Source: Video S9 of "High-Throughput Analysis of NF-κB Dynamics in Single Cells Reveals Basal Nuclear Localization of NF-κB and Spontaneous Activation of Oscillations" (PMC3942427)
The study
The authors film the transcription factor subunit p65 (NF-κB) in many single living cells and develop automated image analysis to measure how much of it is in the nucleus over time, with different doses of the inflammatory signal TNF-α.

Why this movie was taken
It is one example cell from the 1 ng/ml TNF-α dose. The cells are mouse embryonic fibroblasts from a GFP-p65 knock-in mouse; green shows GFP-p65 at physiological levels, so the signal is dim. Top left: close-up of one cell; top right: a wider view including neighbours; image axes appear to be pixel coordinates. Bottom: a trace of NT(t), the background-corrected nuclear fraction of the total GFP-p65 signal (0 = none nuclear, 1 = all nuclear), drawn as the movie advances, apparently for the close-up cell. Nuclei were identified with Hoechst, not shown here. Confocal, 20× objective, open pinhole, one image every 6 min; frames 000 to 060 cover 6 h. TNF-α was added at the second time point. No scale bar.

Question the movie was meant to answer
How does the distribution of p65 between nucleus and cytoplasm change over time in a single cell given this dose of TNF-α?

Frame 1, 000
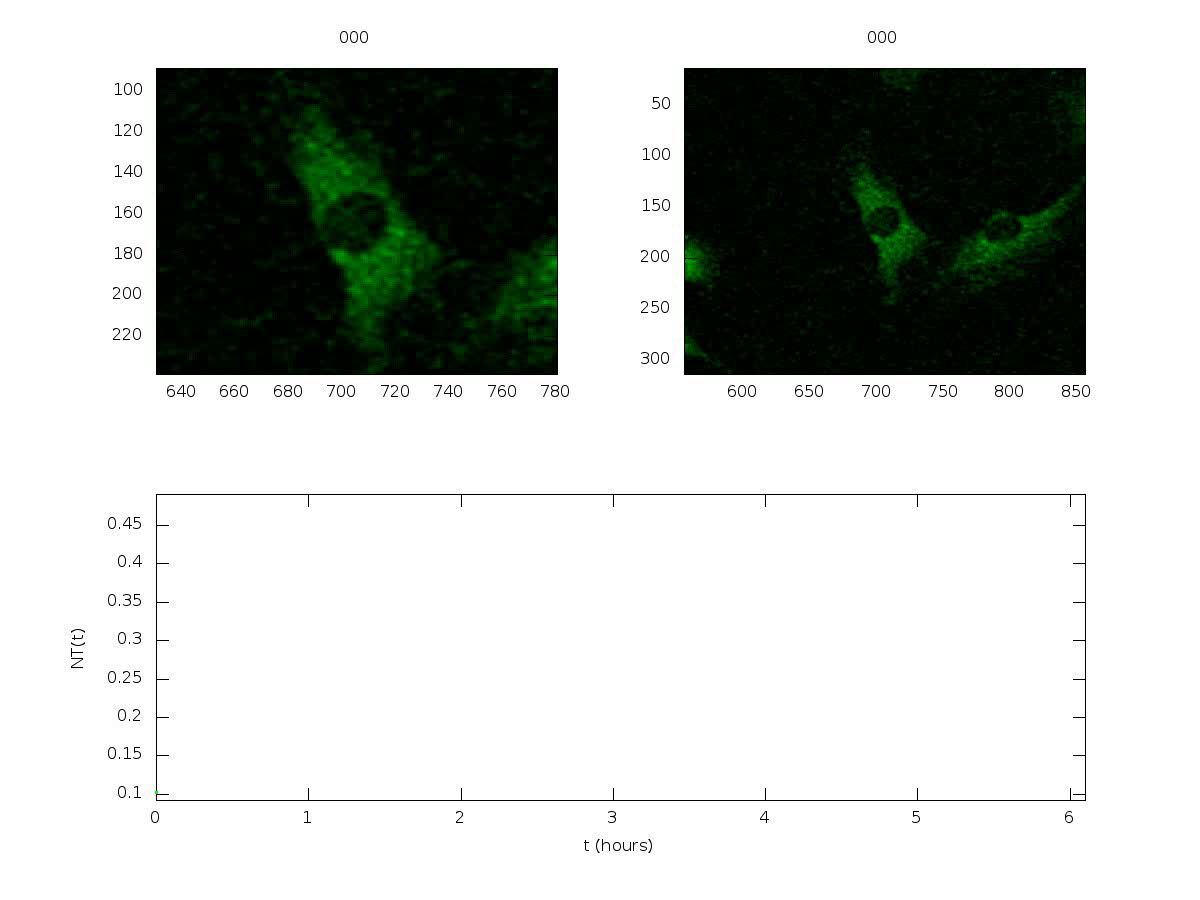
These fibroblasts are at rest, before TNF-α, and hold nearly all their p65 in the cytoplasm. GFP-p65 fills the spindle-shaped cell body and its tapering ends but leaves the nucleus as a dark oval, and the trace starts at NT of about 0.1. The neighbour whose nucleus can be made out shows the same exclusion, so this is the shared unstimulated state. The small nuclear remainder may be real p65 or cytoplasm above and below the nucleus collected through the open pinhole.

From other work, p65, usually paired with p50, is held by IκB proteins, which mask its nuclear import signal and, in the case of IκBα, carry it back out; the resting pattern is thus a balance of slow import and faster export. TNF-α binding to TNFR1 activates the kinase IKK, which marks IκBα for proteasomal destruction and frees p65 to enter the nucleus and switch on inflammatory genes. Among those genes are IκBα itself and A20: new IκBα pulls p65 back out, and A20 dampens IKK.

TNF-α arrives at the next time point. The experiment asks how far and how fast p65 enters this nucleus at 1 ng/ml, and whether feedback then returns it once, repeatedly or only partly.

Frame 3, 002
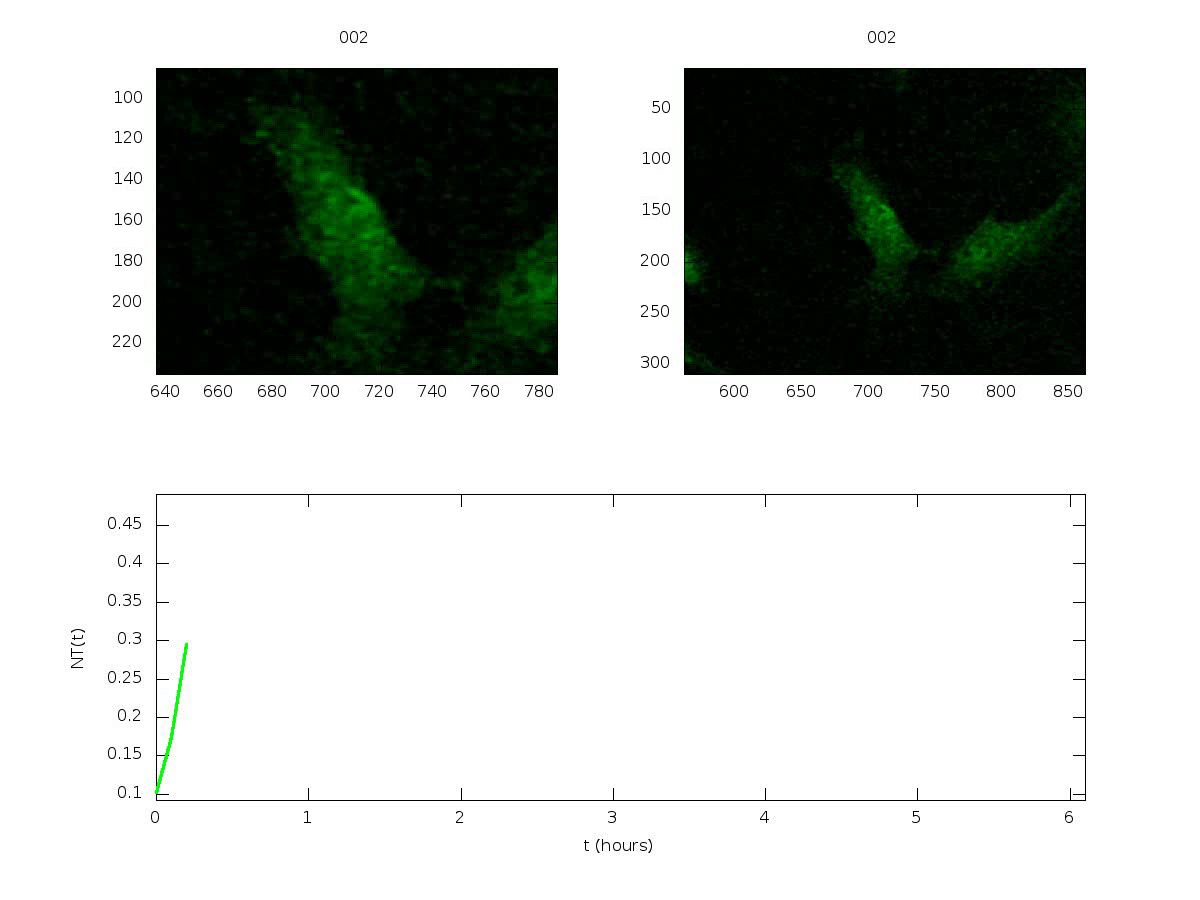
P65 has begun to enter the nucleus, so the resting balance of slow import and faster export has tipped toward import. One image ago, at about the time of TNF-α addition, the nucleus was still a dark oval, about a third as bright as its surroundings. Six minutes later it has filled in and is already about one and a half times as bright as the cytoplasm around it, with a soft outline, and NT has risen from about 0.17 to 0.3. The neighbour's nucleus has filled in as well, as expected if both cells sense the same TNF-α.

Probably IKK is already active and IκBα is being destroyed, unmasking p65's import signal; in other cells this takes some 5 to 10 minutes. A focus shift when TNF-α was added could blur away a dark oval, but could hardly turn it into an excess.

The first step of the trace, from 0.1 to 0.17, came while the nucleus still excluded p65 and had not brightened. It is probably not early entry: the trace seems to be averaged over neighbouring images, so it starts to rise one image before the cell does.

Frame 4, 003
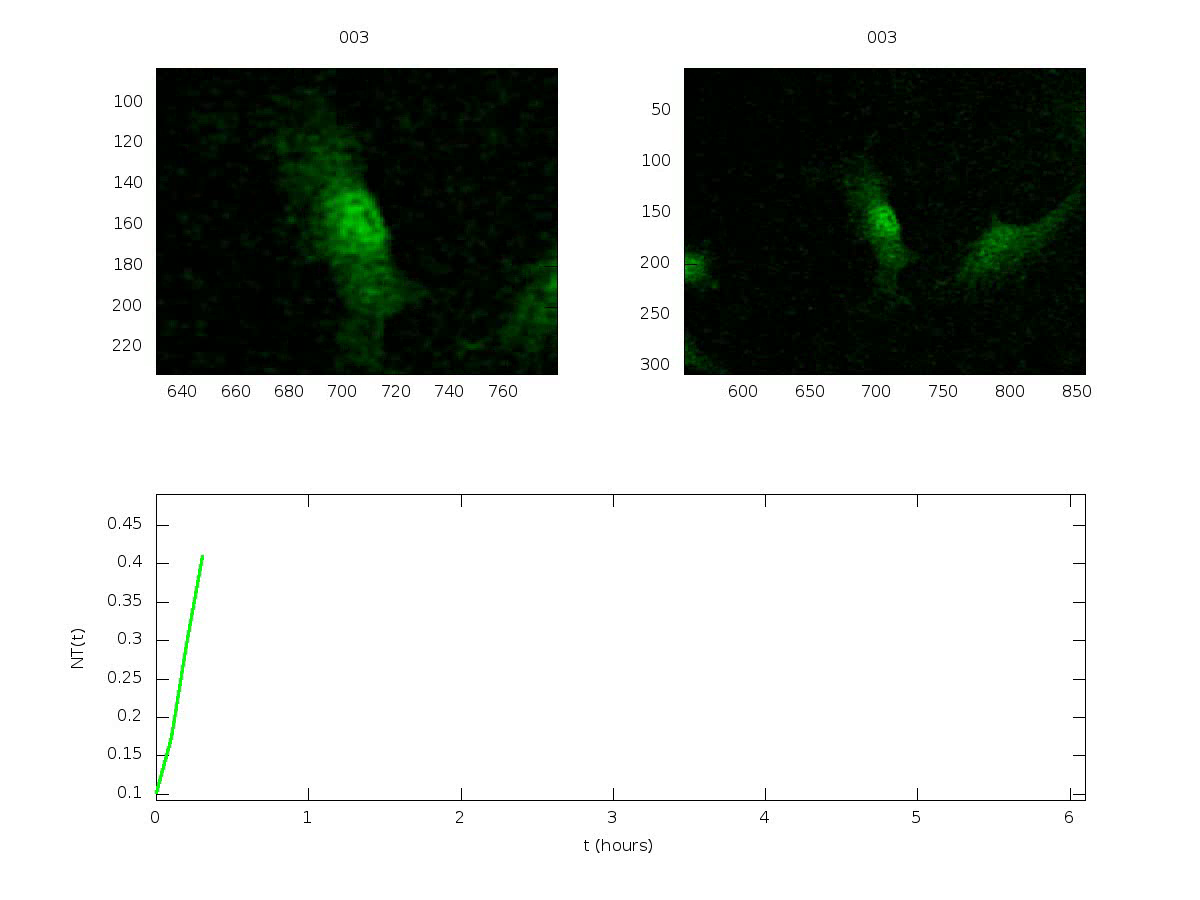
P65 is now concentrating in the nucleus: about 12 minutes after TNF-α, the nucleus stands out as an oval brighter than the cytoplasm around it. Blurring by a focus shift could not produce this, so it confirms that the filling-in at 002 was real entry. The cytoplasm toward both ends of the cell has dimmed as the nucleus brightened, which fits existing p65 relocating; six minutes is also too short for much new p65 to be made.

NT has climbed from about 0.3 to 0.41, nearly as large a step as the one before, so import shows little sign of slowing. Probably IκBα is still being destroyed faster than it is replaced, leaving free p65 to enter with little export against it. Even so, more than half of the measured p65 remains outside the nucleus, which is more concentrated but occupies a small part of the cell.

The neighbour's centre is also somewhat brighter than its ends, though its nuclear edge is less distinct.

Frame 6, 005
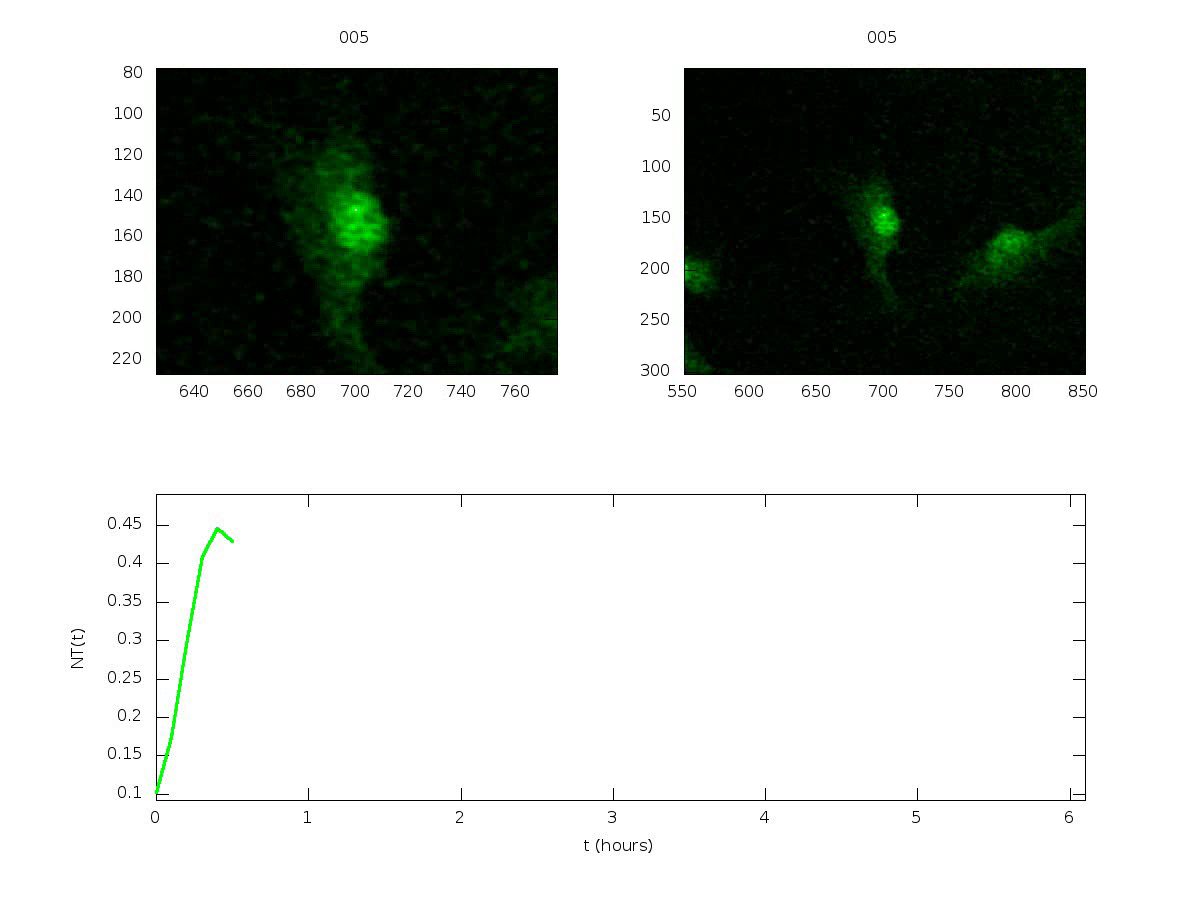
Net entry of p65 has slowed sharply, and the nucleus is near a plateau about 24 minutes after TNF-α. NT gained only about 0.035 in the first six minutes, reaching 0.445, then slipped to about 0.43. That dip is too small to call export; the nucleus still stands out clearly against its cytoplasm.

Import and export are now probably close to balance, with p65 molecules still crossing both ways. The remaining cytoplasmic signal shows that over half of the measured p65 has not accumulated in the nucleus. At 1 ng/ml, IKK may have left some IκB intact, or other IκB proteins may hold p65 back. New IκBα could also be starting to contribute: in other fibroblasts its mRNA rises within this time and protein follows soon after. A continued fall in NT would favour that feedback, while a flat trace would favour simple balance.

The neighbour's nucleus is now distinctly brighter than its cytoplasm, confirming p65 accumulation there too, apparently somewhat later.

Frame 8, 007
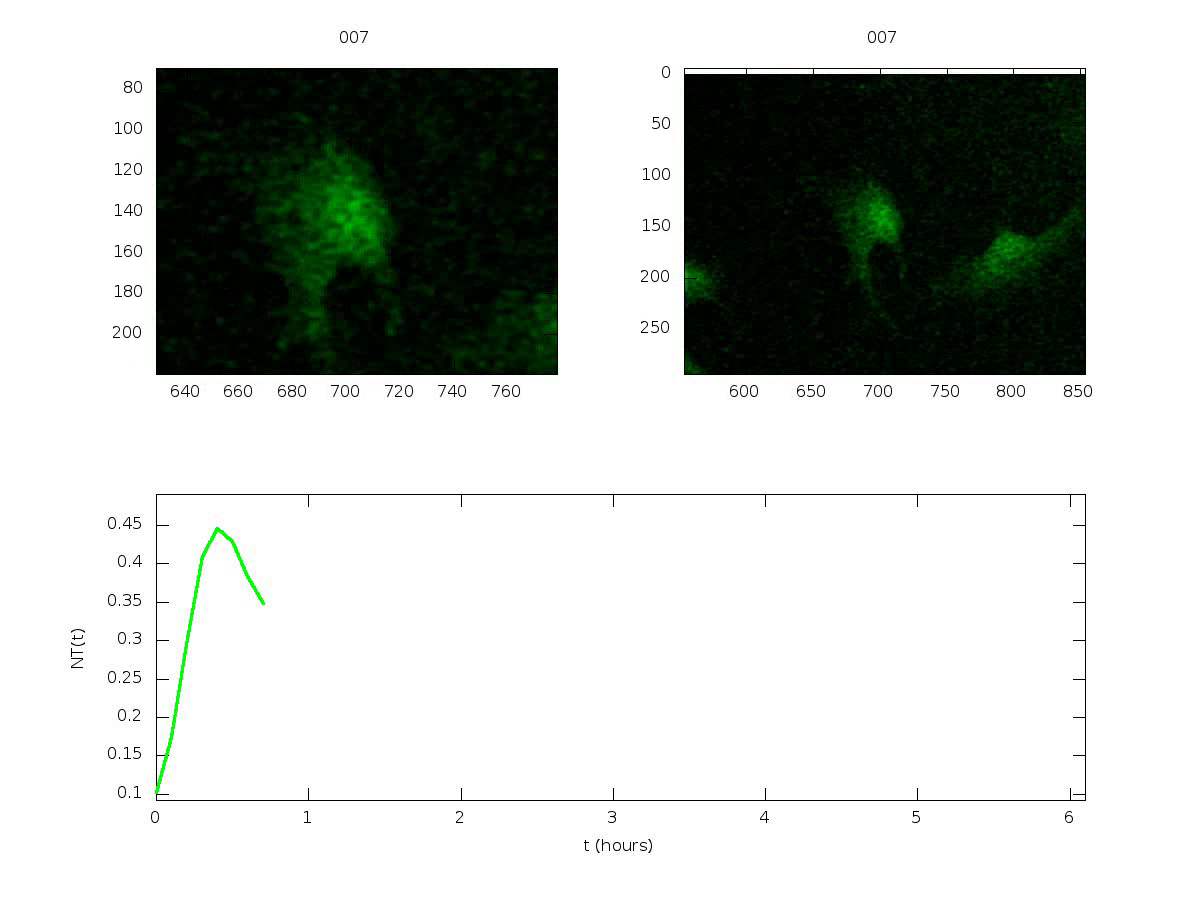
P65 is now leaving the nucleus faster than it enters, about 36 minutes after TNF-α. NT has dropped from about 0.43 to 0.385 and then 0.35, roughly a third as fast per image as it rose. The plateau near 0.445 was thus brief: the nucleus was at its brightest relative to the cytoplasm at 004 and 005 and began to fade one image later.

The nucleus has lost its sharp contrast, falling from nearly three times to about 1.7 times the brightness of the cytoplasm around it. This continued fall favours feedback: newly made IκBα probably enters the nucleus, strips p65 from DNA and carries it out. Declining IKK activity would help by letting that IκBα survive. The movie shows neither protein.

The cell has also broadened, and a second thin process now extends beside the first, so flattening or a focus shift may account for some of the blurring. The neighbour's nucleus has softened too, which fits either shared export or poorer focus; a continued drop in NT, ideally with the dark oval returning, would support export.

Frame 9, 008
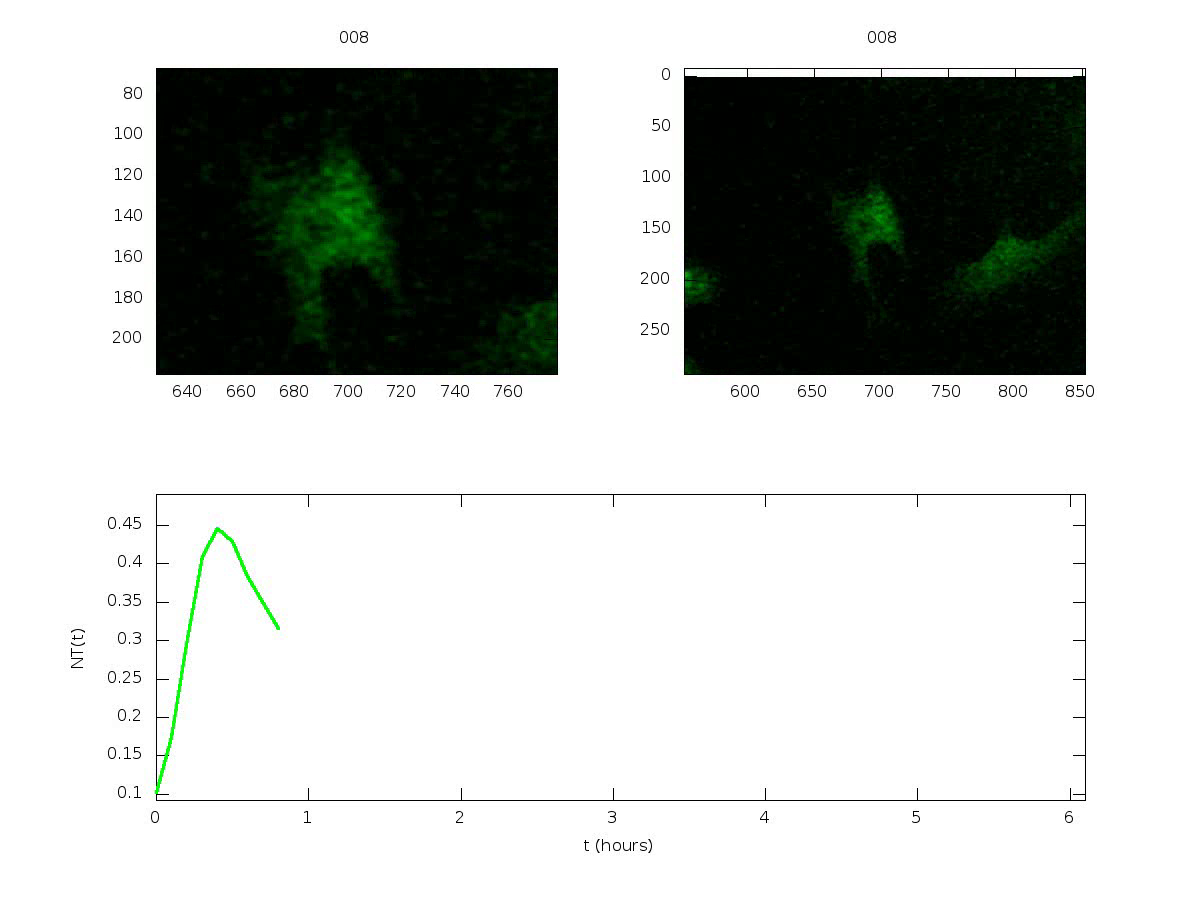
P65 is still leaving the nucleus, about 42 minutes after TNF-α, and at a nearly steady pace: NT has fallen from about 0.35 to 0.315, a step about as large as the one before. The nucleus is now about one and a half times as bright as the cytoplasm around it, half its contrast at 005. The contrast was much the same on the way in, at 002, when NT was about 0.3, so image and trace agree. The whole image is also dimmer, but a uniform loss of signal would largely cancel in a fraction such as NT.

The neighbour's nucleus has likewise faded into its cytoplasm, which makes shared export more likely, though poorer focus is still possible there.

The steady fall strengthens the case for feedback by new IκBα, with export outpacing import by a fairly constant margin. Just over a third of the rise has been reversed. The dark oval has not returned, so p65 probably still has access to its target genes.

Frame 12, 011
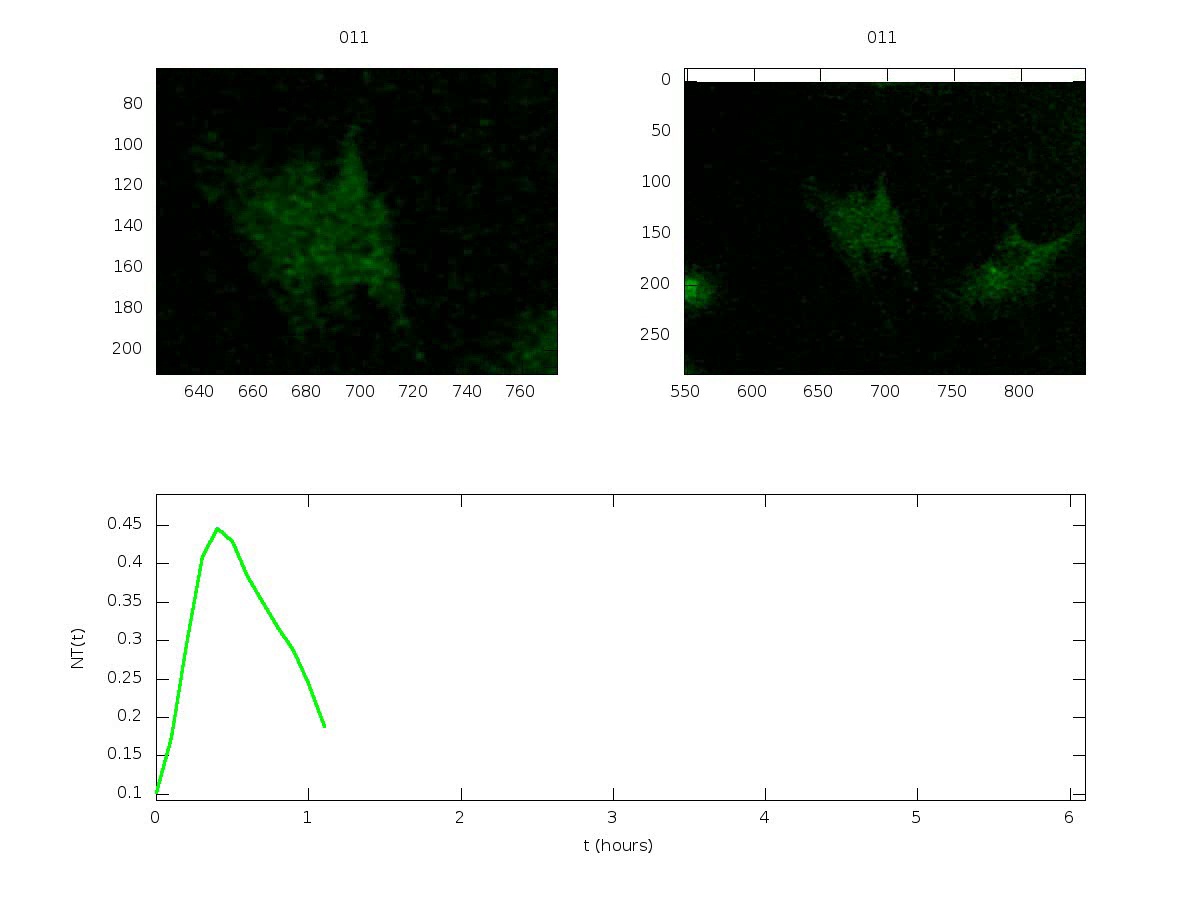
P65 is leaving the nucleus faster and faster, and about 60 minutes after TNF-α roughly three quarters of its rise has been reversed. NT fell from 0.315 to about 0.285, 0.245 and then 0.19, in growing steps, so the constant margin of export suggested at 008 did not hold.

With less p65 left inside, a fixed export rate would give shrinking steps. Export per remaining molecule must therefore be rising, or import falling. Accumulating new IκBα could do both, by carrying p65 out and holding it in the cytoplasm, probably helped by weakening IKK activity.

The nucleus no longer stands out, and p65 looks nearly even across the body, without a clear dark oval yet. The cell has also spread into a broad, many-pointed shape; a thinner layer of cytoplasm over the nucleus, or a poorer nuclear outline, could exaggerate the fall. The neighbour seems to be clearing its nucleus too: over the last two images a dim round area rimmed by p65 has appeared near its concave edge, where its nucleus was bright.

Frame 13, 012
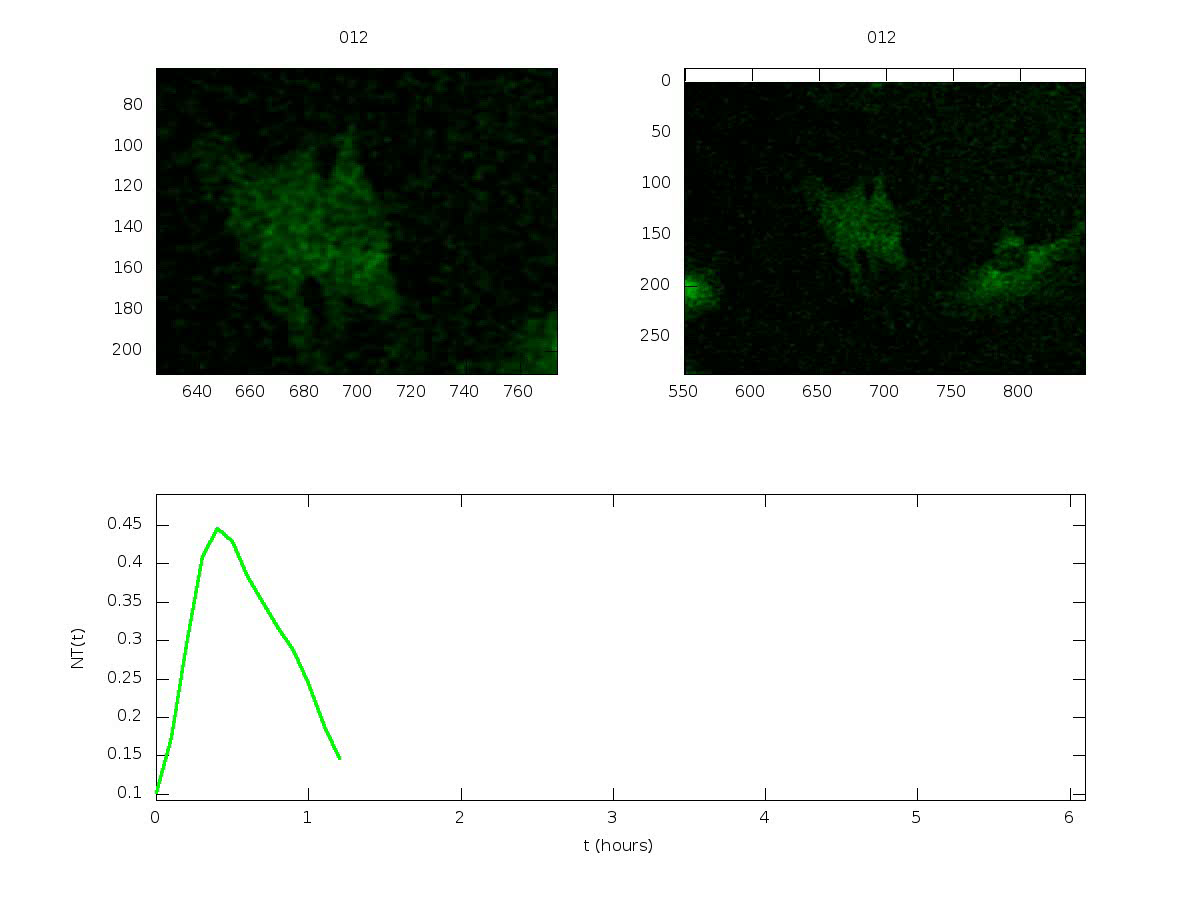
P65 is still being cleared from the nucleus about 66 minutes after TNF-α, and the cell is close to its resting distribution. NT fell from about 0.19 to 0.145, so nearly nine tenths of the rise has been reversed. This step is slightly smaller than the last. Less p65 remains to leave, so the slowing does not require weaker export; new IκBα probably still dominates, with import low.

The image supports the trace, although p65 looks patchy and the clear dark oval of rest is not back: the nuclear region is now about 0.7 times as bright as the cytoplasm around it, against about 0.3 at rest and 1.5 at 002. The deepening dark notch lies between processes at the cell edge and is probably a gap, not the nucleus. Thinner cytoplasm in the spread cell may lower NT a little.

The neighbour's round area has darkened and is rimmed by p65, probably its nucleus excluding p65 again, though a gap closing at its concave edge could look the same.

